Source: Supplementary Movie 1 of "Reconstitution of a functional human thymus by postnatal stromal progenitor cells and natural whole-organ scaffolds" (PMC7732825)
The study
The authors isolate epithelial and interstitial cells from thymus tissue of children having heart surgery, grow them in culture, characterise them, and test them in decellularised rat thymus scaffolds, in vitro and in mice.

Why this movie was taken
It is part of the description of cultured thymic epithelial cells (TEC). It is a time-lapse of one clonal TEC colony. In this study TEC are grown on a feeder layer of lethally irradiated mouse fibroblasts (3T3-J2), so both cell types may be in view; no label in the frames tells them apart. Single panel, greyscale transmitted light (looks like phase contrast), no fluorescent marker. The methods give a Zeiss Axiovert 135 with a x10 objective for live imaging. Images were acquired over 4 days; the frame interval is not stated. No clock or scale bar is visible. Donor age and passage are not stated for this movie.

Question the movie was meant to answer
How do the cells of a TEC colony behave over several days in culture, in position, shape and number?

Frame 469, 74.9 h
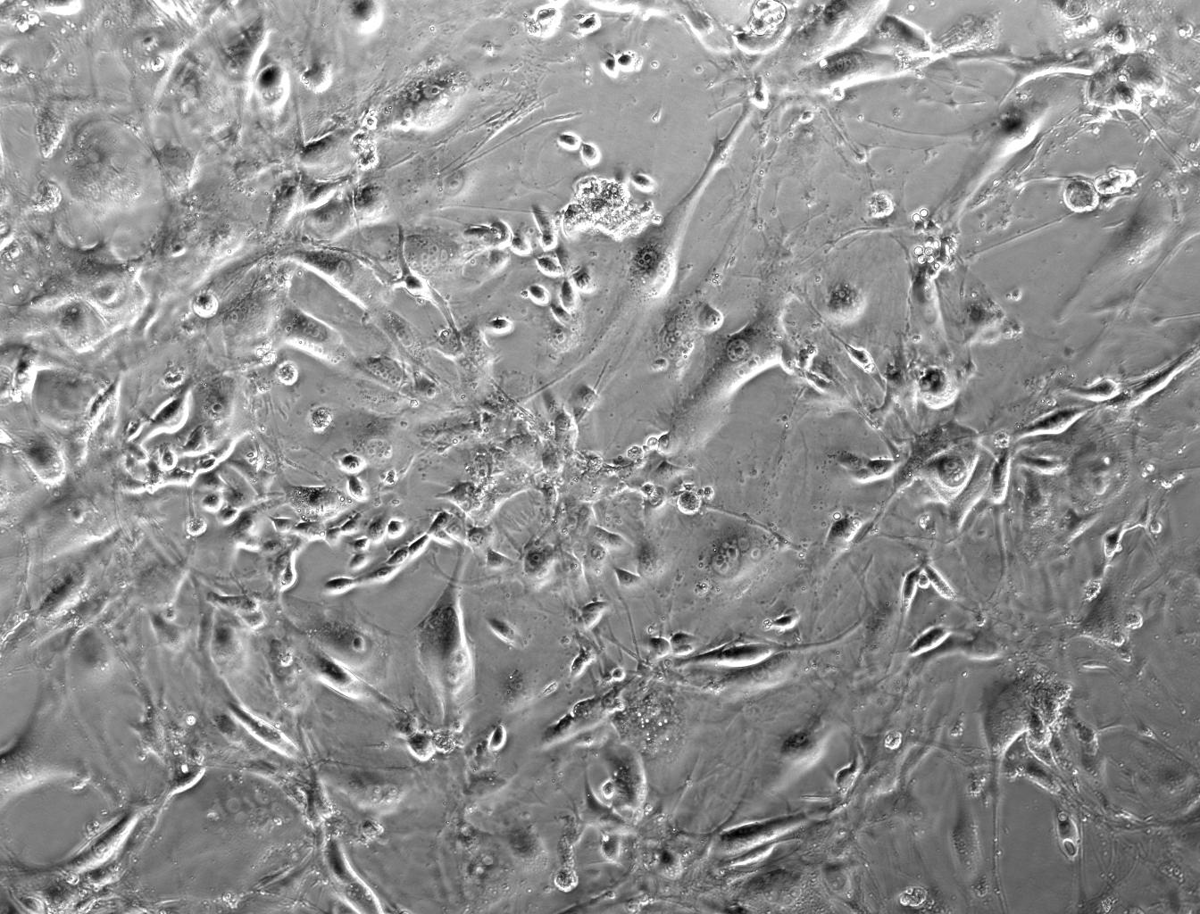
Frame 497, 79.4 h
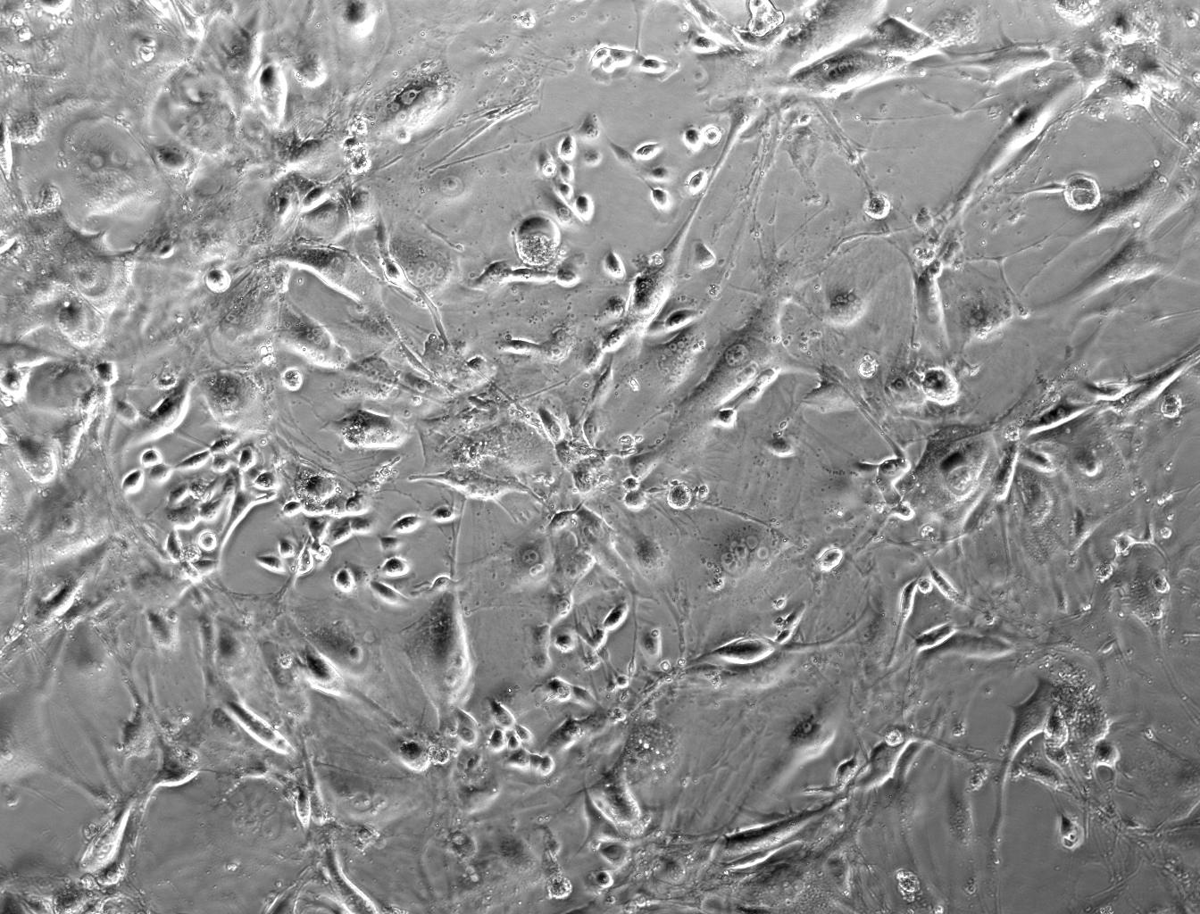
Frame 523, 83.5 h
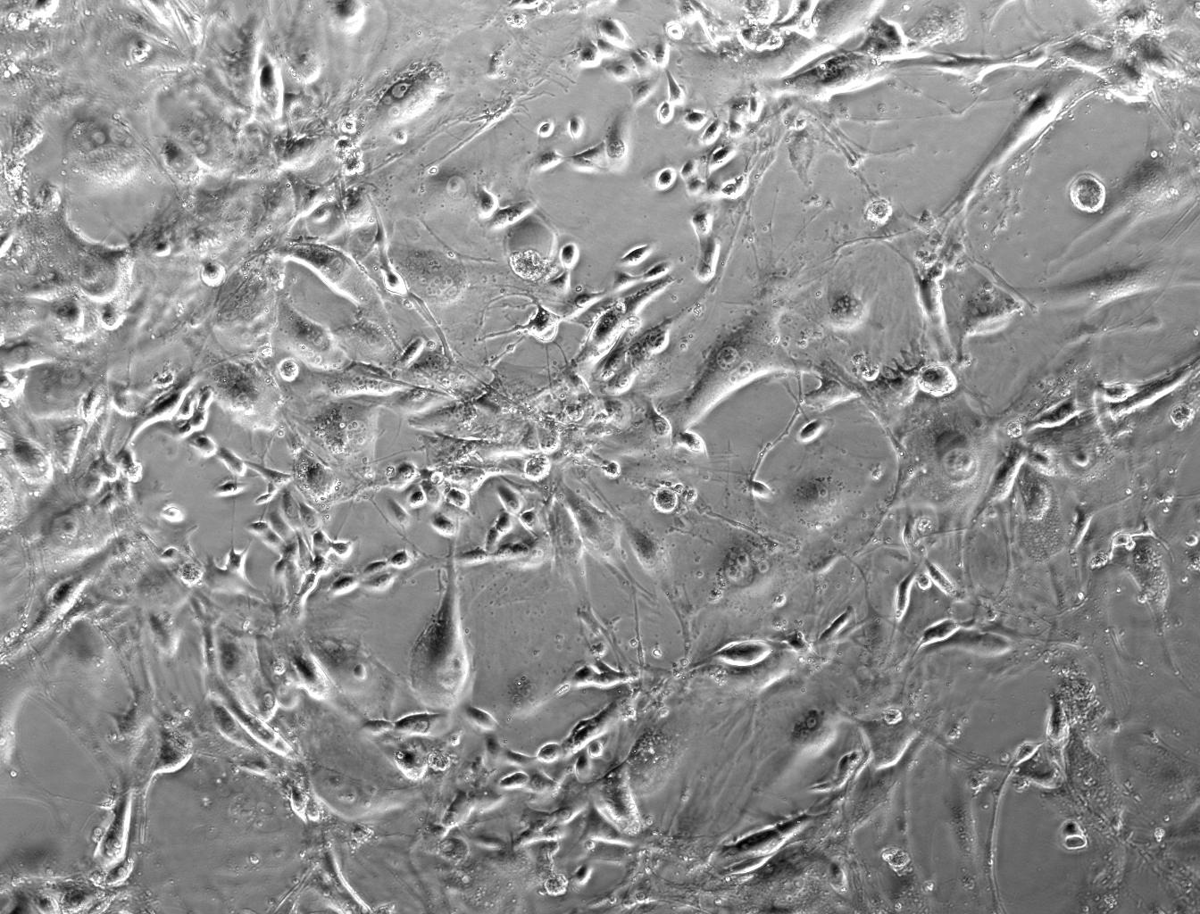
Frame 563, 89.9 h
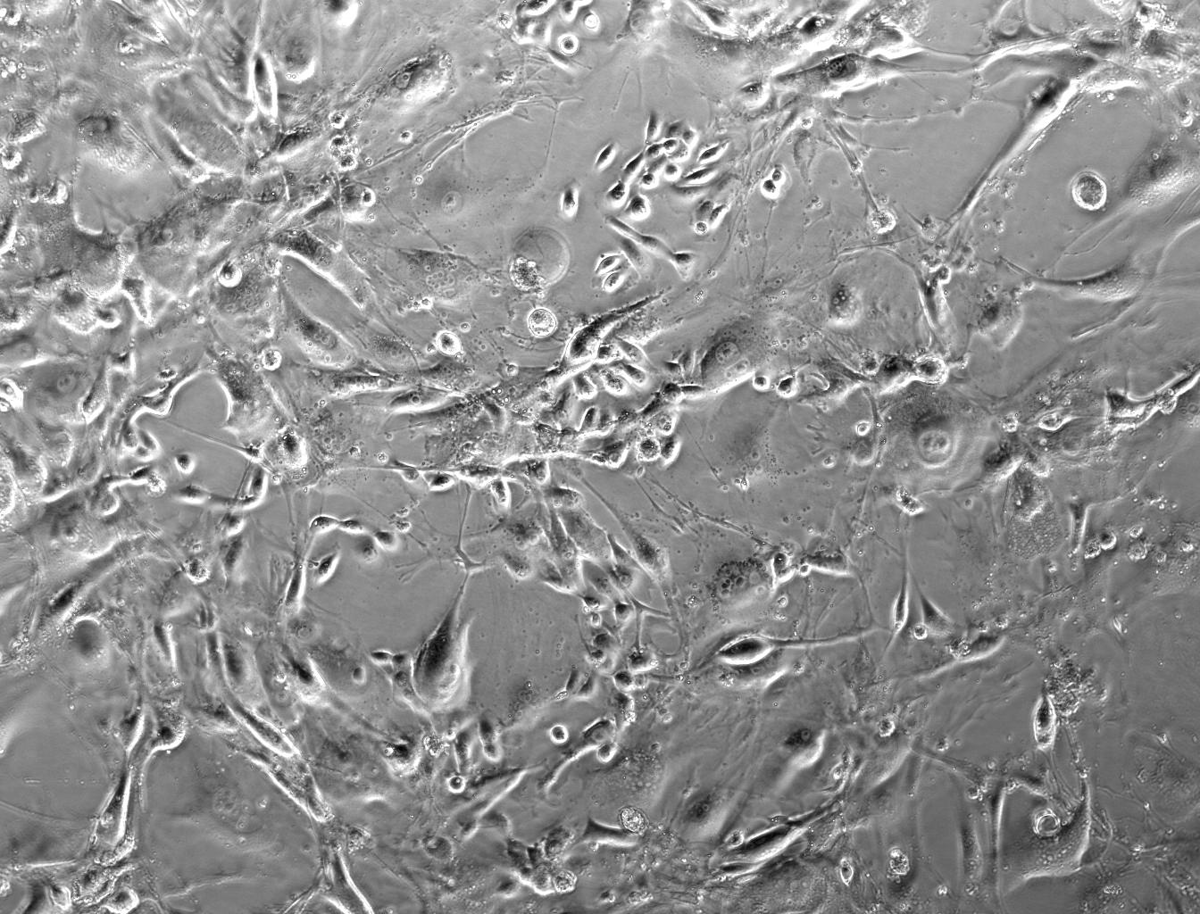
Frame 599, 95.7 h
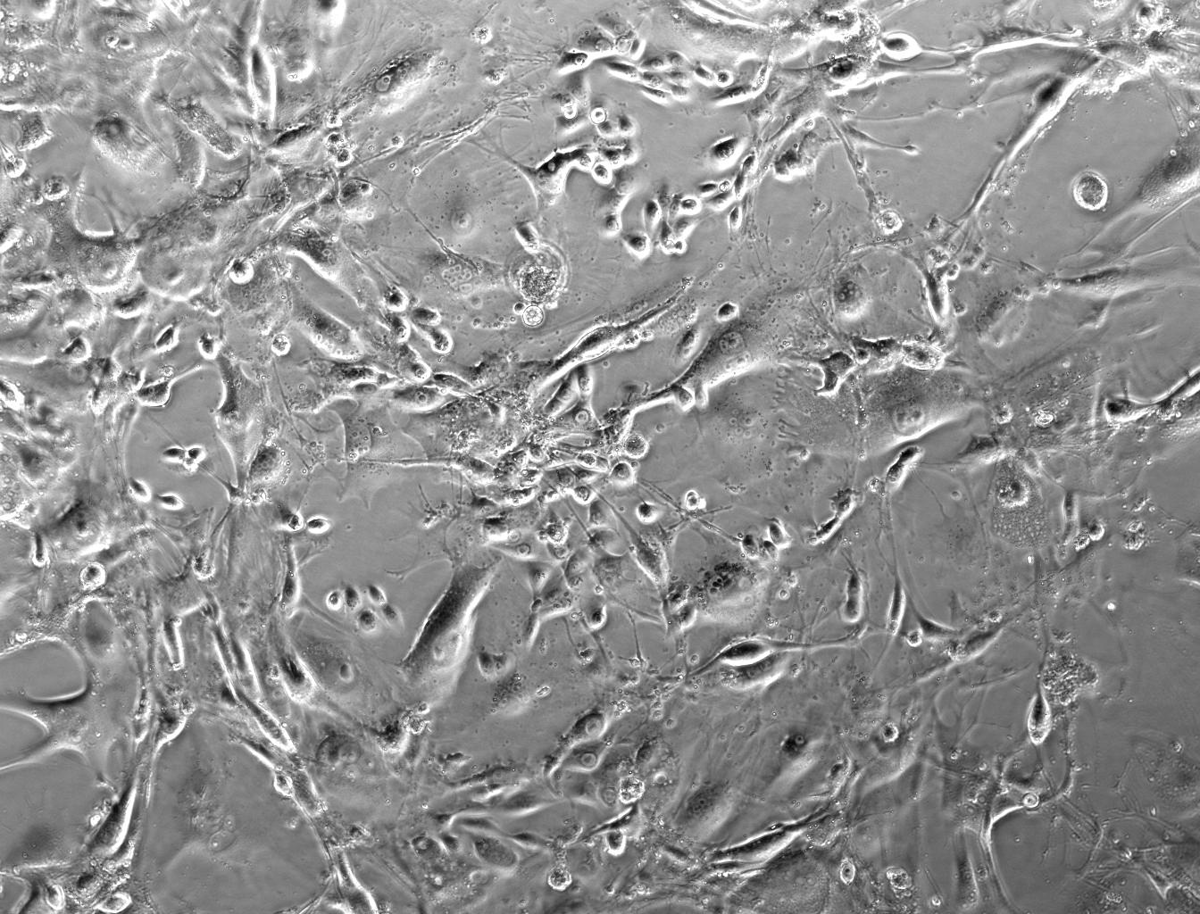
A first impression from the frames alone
A loose swarm keeps its territory for about a day without stable cell contacts. Seen: from about 74 to 96 h dozens of separate oval or teardrop cells repeatedly cluster, fan out and regroup, yet remain a recognisable group with feeder-only surface around much of it. Established: cells crawling independently with only brief contacts should diffuse apart, while junction-bound epithelium should form a sheet. Neither matches. Inference: something may hold the group together at a distance, such as a secreted attractant, a self-laid matrix trail, or contact attraction followed by contact repulsion. A loose swarm would be an unusual mode for an epithelial clone. Feeder borders or continuous recruitment could imitate it.

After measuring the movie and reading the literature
Loose thymus cell swarm sits between feeder cells
In one movie, a loose group of fast-crawling thymus cells stays for a day in a gap between feeder cells and is spaced only slightly more tightly than chance, so no long-range attraction is needed, although whether the feeders actually stop the cells could not be shown.

What fell short comes first. If feeders fence the swarm, cells reaching a feeder edge should turn back more often than at an imaginary line in open ground. The movie's 19-min interval defeats this test: of 17 tracked approaches, 11 were lost, 5 returned and 1 crossed, not distinguishable from virtual lines (p = 0.19 left, 1.0 right). Fencing is therefore an inference from where cells are found, not from how they react.

What is seen: small cells, taken to be thymic epithelial cells (TEC), crawl separately through an upper clearing from about 74 to 96 h without forming a sheet. The clearing lies between a feeder fibre bundle on the right and flat feeders on the left. Across a line traced along the bundle itself, occupancy drops from 0.58 inside to 0.02 or less from 30 half-resolution px outside. In one episode cells gather along the bundle and return inward. In one event, as a spindle feeder left, a strip of ground rose to 0.60 occupancy while neighbouring ground did not rise. The clearing is otherwise open. Of 80 tracked outline crossings, 46 were at the bottom or top and 34 at the sides, and late in the movie cells also appear beyond the bundle. So this is an exchanging part of the colony with leaky sides, not a self-contained group.

Spacing inside is close to chance. Across 70 frames pair clustering averaged 0.1-0.35 standard deviations above shuffled positions, while planted clusters scored 2.5-5.7. Exact independence is nevertheless contradicted by a small excess, about 4-8% of pairs within 35-50 px, under all four settings. This test assumes the confinement, so it speaks against tight mutual attraction but cannot exclude an attractant spanning the whole clearing. Simulated unfenced walkers leave more cells outside (ratios 0.50-0.57) than observed (0.085-0.137), and a perfect fence leaves none; the persistence was assumed.

The first reader's interpretation, a signal at a distance, has no positive support beyond that small excess. Feeder layout with recruitment is the simplest account, about 65% likely; unexplored ground, matrix or an attractant remain possible.

The paper presents this movie as evidence of high TEC motility. Figs 1-3 and Supplementary Figs 1-2 show no spatial analysis. The nearest opened study found ordinary fibroblasts interspersed with epithelial cells while fibrosarcoma cells were repelled, which gives no support to simple feeder repulsion. What is new is a description of one clone.

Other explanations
1. Secreted attractant or co-attraction. For: 1.5-9.4% pair excess. Against: lateral edges coincide with feeder structures; spacing near chance. Not excluded: the shuffle null already contains the confinement, so an attractant acting over the whole arena would be invisible to it. Needs wash-out or feeder-free culture, not possible here. About 10%.
2. Self-laid matrix or simply not yet explored ground. For: the clearing is re-used and spreads slowly; ground beyond the bundle starts to be entered late. Against: a sharp edge at the bundle. Cannot be separated from fencing here. About 12%.
3. Brief contact attraction or streaming. For: arcs and streams, frames 535-551, excess at 35-50 px. Against: no significant excess at 20 px. May explain the residual; about 8% for retention.
4. Recruitment from the colony. For: 27 bottom and 19 top crossings. Against: alone would not give lateral edges. Contributes; about 4% alone.
5. Imaging artefact. Against: a check. Under 1%.

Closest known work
Nearest opened: PMC6589087 (passages): HaCaT epithelial cells stay interspersed with NIH3T3 but segregate from HT1080 fibrosarcoma cells by EphB2/ERK repulsion; fibroblasts make epithelial clusters smaller. Same: epithelial-mesenchymal borders in co-culture. Differs: other cells, no irradiated feeder; fibroblasts did not repel, which does not favour simple feeder repulsion here. Left as new: only the spatial description of one loose TEC clone among 3T3-J2 feeders.
PMC7732825 (source, passages): same movie, high motility; no spatial analysis found.
PMC6904747 (passages): keratinocyte colonies on 3T3-J2, motion measured; densely packed, not loose.
PMC3628097 (passages): EGF spreads keratinocyte colonies with contacts kept.
PMC4152153 (passages): neural crest co-attraction plus contact inhibition, the mechanism suggested by the first reader; not needed here, not excluded.
PMC10617125 (passages): mouse clonogenic TEC called proliferative and migratory.
PMC10695941 (abstract only): contact inhibition in confined cells, 1D model.

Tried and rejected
First motion-map script gave no output; redone at half resolution. Static debris in the first detection set removed before retesting. Pulsed gather-and-disperse cycles (rings at 525, 551, 601; clusters at 539, 563, 593): clustering score autocorrelation about 0 by 3 kept frames, no clear period, rejected. Threshold and arena size varied; weak excess persists. Barrier encounter test: inconclusive, 11 of 17 approaches lost by the tracker. Not possible here: feeder-free, wash-out or adhesion-blocking controls, frame intervals of 5 min, a second colony. Cell identity, scale and divisions not established.

